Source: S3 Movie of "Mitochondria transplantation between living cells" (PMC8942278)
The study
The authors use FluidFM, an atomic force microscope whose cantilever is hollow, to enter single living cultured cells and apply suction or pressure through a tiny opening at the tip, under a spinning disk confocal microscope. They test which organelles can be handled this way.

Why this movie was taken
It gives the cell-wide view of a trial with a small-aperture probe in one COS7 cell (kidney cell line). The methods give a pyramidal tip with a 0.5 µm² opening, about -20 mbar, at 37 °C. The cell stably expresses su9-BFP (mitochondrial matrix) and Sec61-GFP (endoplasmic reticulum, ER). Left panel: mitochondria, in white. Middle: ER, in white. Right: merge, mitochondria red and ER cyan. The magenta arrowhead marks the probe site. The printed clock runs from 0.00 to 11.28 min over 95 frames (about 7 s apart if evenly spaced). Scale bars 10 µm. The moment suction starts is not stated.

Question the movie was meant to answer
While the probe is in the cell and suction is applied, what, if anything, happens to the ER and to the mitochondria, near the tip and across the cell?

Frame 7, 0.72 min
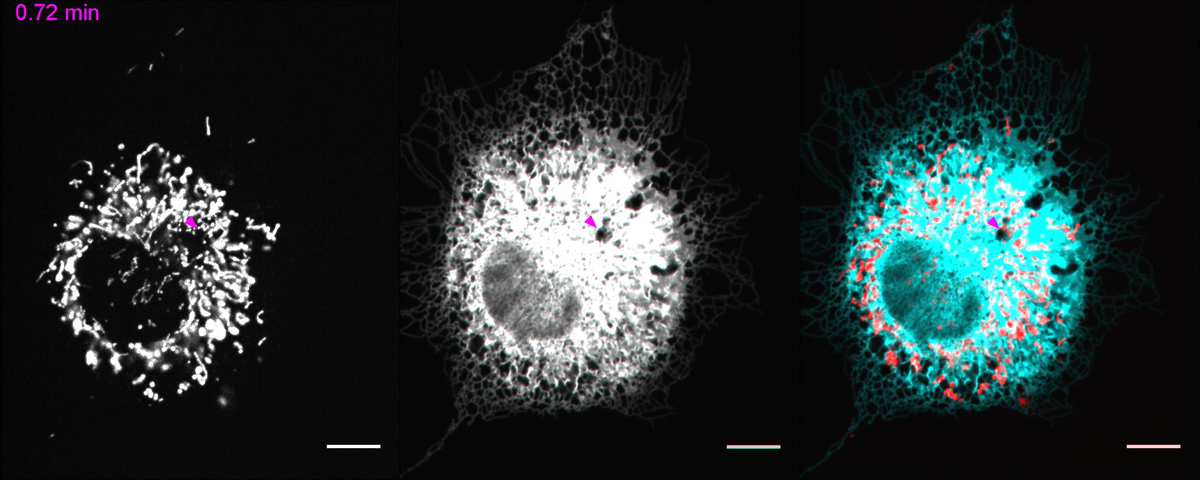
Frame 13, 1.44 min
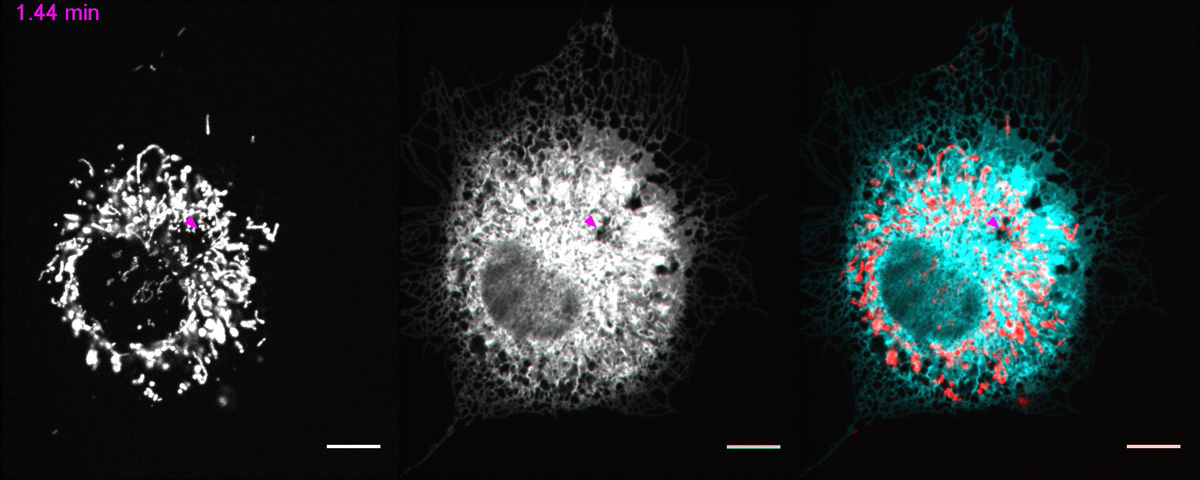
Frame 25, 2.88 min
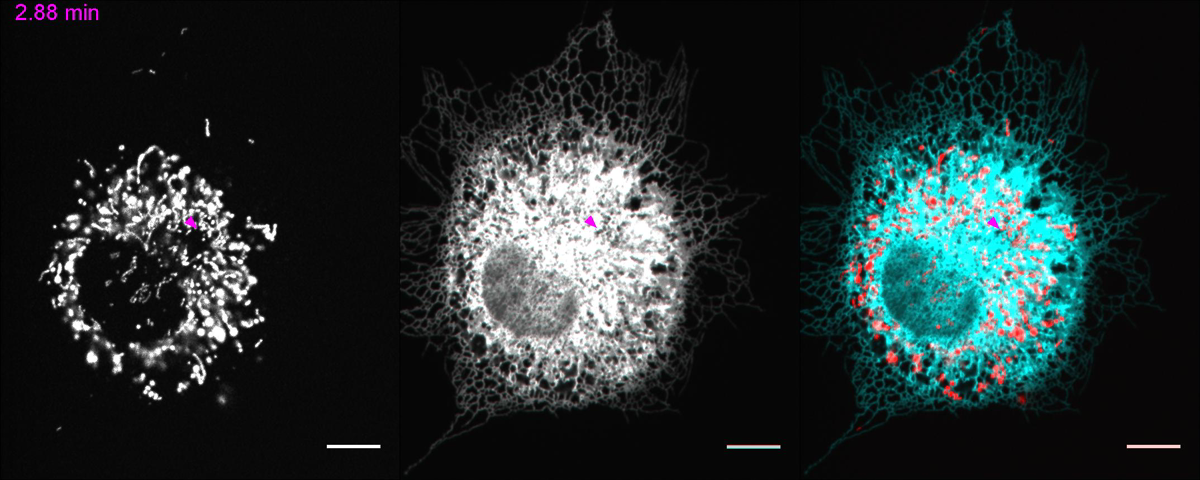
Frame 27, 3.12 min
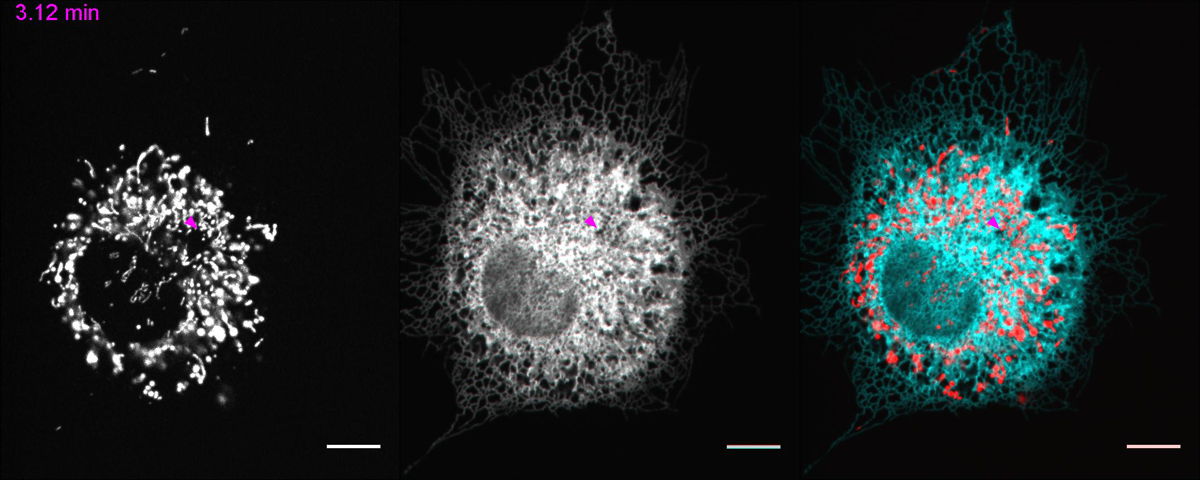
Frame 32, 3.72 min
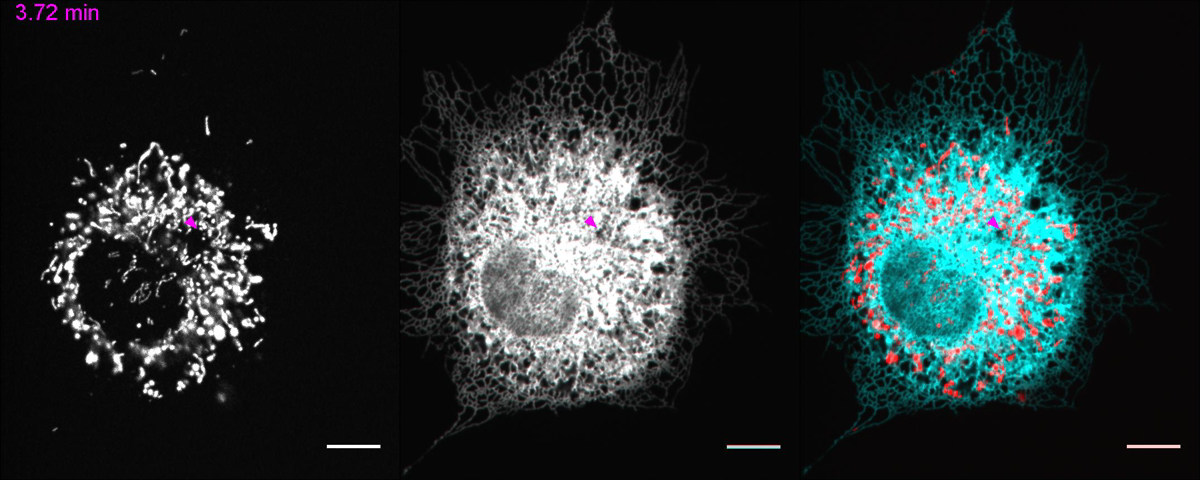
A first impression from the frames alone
The cell-wide response starts as the first ER hole closes, not when it opens: possibly a delayed membrane breakthrough. Seen: the first ER-poor hole opens by 0.24 min and persists to about 1.32 min while mitochondria keep their shape and smooth ER spreads. Between about 1.44 and 1.92 min the hole refills, mitochondria start to shorten and round cell-wide, and smooth sheets start to break into mesh. Inference: if opening the hole had breached the plasma membrane, the global response should have started more than a minute earlier. One reading is that the pyramid first only indented an intact membrane and pushed ER aside. Breakthrough or tip withdrawal at about 1.4-1.7 min would then relax the indentation, so ER returns, and open a leak that triggers the organelle response. A slow signal after true entry, or a focal change, could also fit. The order of events could give a purely optical readout of true penetration.

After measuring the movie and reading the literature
Organelles freeze as ER refills probe hole
In one cell, about a minute and a half after a hollow microscopic needle pushed organelles aside, the ER flowed back into the gap and mitochondria abruptly slowed and then began to round up; this resembles a known freeze after calcium entry, which was not measured here, and does not show that the needle broke through late.

What is missing comes first: this cell has no calcium, dye, force or pressure record, and the ER sequence was seen in one cell only. The cause is therefore untested.

The sequence itself is real. At the probe site a dark hole opens in the ER by 0.24 min, stays until 1.32 min, and fills between 1.44 and 1.92 min. Mitochondria keep their area until frame 14, then shorten and bead. Smooth ER at the upper right border starts to break into mesh from frames 16-19; the left and bottom borders change little, so the ER change is regional rather than cell-wide at first.

A sharper sign was missed. Between 1.68 and 1.80 min mitochondrial motion drops within one 7-second frame, most strongly near the tip and less beyond 18 um. Refilling leads the freeze by two or three frames.

The delayed-breakthrough reading is not supported. Between frames 1 and 2 mitochondria near the tip were pushed outward by half a micrometre. At refill there was no second push and no recoil, though the same measurement detects the first push easily. This speaks against a sudden drop of the tip and against withdrawal; it does not prove that the membrane was open from the start. One result favours withdrawal: the late hole drifts upward with the mitochondria.

The premise also fails in the authors' U2OS calcium movies (three movies, two cells). In S7 the tip enters and pulls on mitochondria for over a minute with no calcium rise. In S8, the same cell, calcium rises about 9 seconds after the push, and mitochondria quieten and become round. In S9 calcium rises almost at once without cell-wide rounding. Thus a delay was seen in 1 of 3, rounding in 1 of 2 with calcium. S8 also shows a small inward movement as calcium starts, which S3 lacks.

A late leak around a tip already in place, with calcium entry, is the likeliest account (about 55%). The nearest paper I opened, on calcium-mediated actin reset, reports that pointed AFM tips above 50 nN trigger calcium-driven ER actin, and that mitochondria and ER stop within seconds and later resume. The freeze is then a new case of a known response; only the ER refill just before it is new, in one cell.

Suction onset could explain the refill: S3 Fig first marks the cantilever at 1:48 and ER change from 2:10. The paper reports the sheet-to-tubule change and calls mitochondria unperturbed; the freeze is not described. I also opened Fig 2 and S6 Fig; the latter shows that pearling by suction does not need calcium.

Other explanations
1. Delayed breakthrough of an intact membrane, about 10%. For: one early push, quiet interval, then response. Against: no second displacement at frames 13-17 (radial flow within +/-0.025 um/frame versus 0.53 at entry); S7 and S8 show entry need not give an early response; high force set point. Deciding test, force log or dye, cannot be run.
2. Tip withdrawal relaxing a dent, about 12%. For: the hole closes, and the late hole minimum moves from y=234 to 229 while mitochondria drift about 4 px the same way, which would suit a wound carried by the cell. Against: no recoil; similarity to frame 1 within 10 um stays 0.67-0.70 through frame 25.
3. Suction onset draws ER to the aperture, about 35% for the refill alone (overlaps with the best account). For: text says ER is pulled to the tip; S3 Fig first marks the cantilever at 1:48. Against: no inward mitochondrial flow; suction time not stated.
4. Slow signal, light stress or stretch-activated calcium without a leak, about 18%. For: the delay, no mechanical cue at 1.4-1.8 min. Against: drop within one 7 s frame.
5. Focal or display artefact, under 5%. Gain step is at frame 7, not 15; correlation is insensitive to gain.

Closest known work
PMC5140269 (CaAR, opened in passages), nearest: same - pointy AFM tip as trigger, calcium influx, mitochondria and ER immobilised within seconds, later recovery; differs - MCF-7 and HeLa for the organelle tests, actin and calcium imaged, no suction or parked hollow probe. Left as new: only the order in one COS7 cell, ER refilling around the probe site 14-22 s before the freeze.
PMC8942278 (source, opened): same cell and setup; S7/S8 separate entry from calcium influx; differs - hole and arrest are not timed.
PMC8032717 (opened): penetration read from force curves; other tips, no organelle readout.
PMC6057332 (opened): FluidFM review; no delayed leak in the passages read.
PMC7044169 (abstract only): wounding gives reversible calcium- and MIRO-1-dependent mitochondrial fragmentation. PMC2668765 (abstract only): reversible ER fission in neurons. PMC2018699 was opened by mistake and is unrelated.

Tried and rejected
Hole centroid by thresholding locked onto the arrowhead when the hole was shallow and was not used. Elongation ratio was uninformative in S3 because mitochondria overlap. First script failed on a missing module. Mitochondrial drift of about 4 px develops after 3 min and does not explain 1.8 min. S7, S8 and S9 contain image-jump frames with noisy flow, so only large tip-centred pushes were used; S9 has two push steps (frames 29 and 33), so its entry time is uncertain. S8 bleaching and display rescaling limit its motion measure. Focus, gain and lateral drift were checked and rejected for frames 13-17. Not run: calcium, dye, force, pressure, unprobed-cell and indentation-only controls; no such data are available for S3.

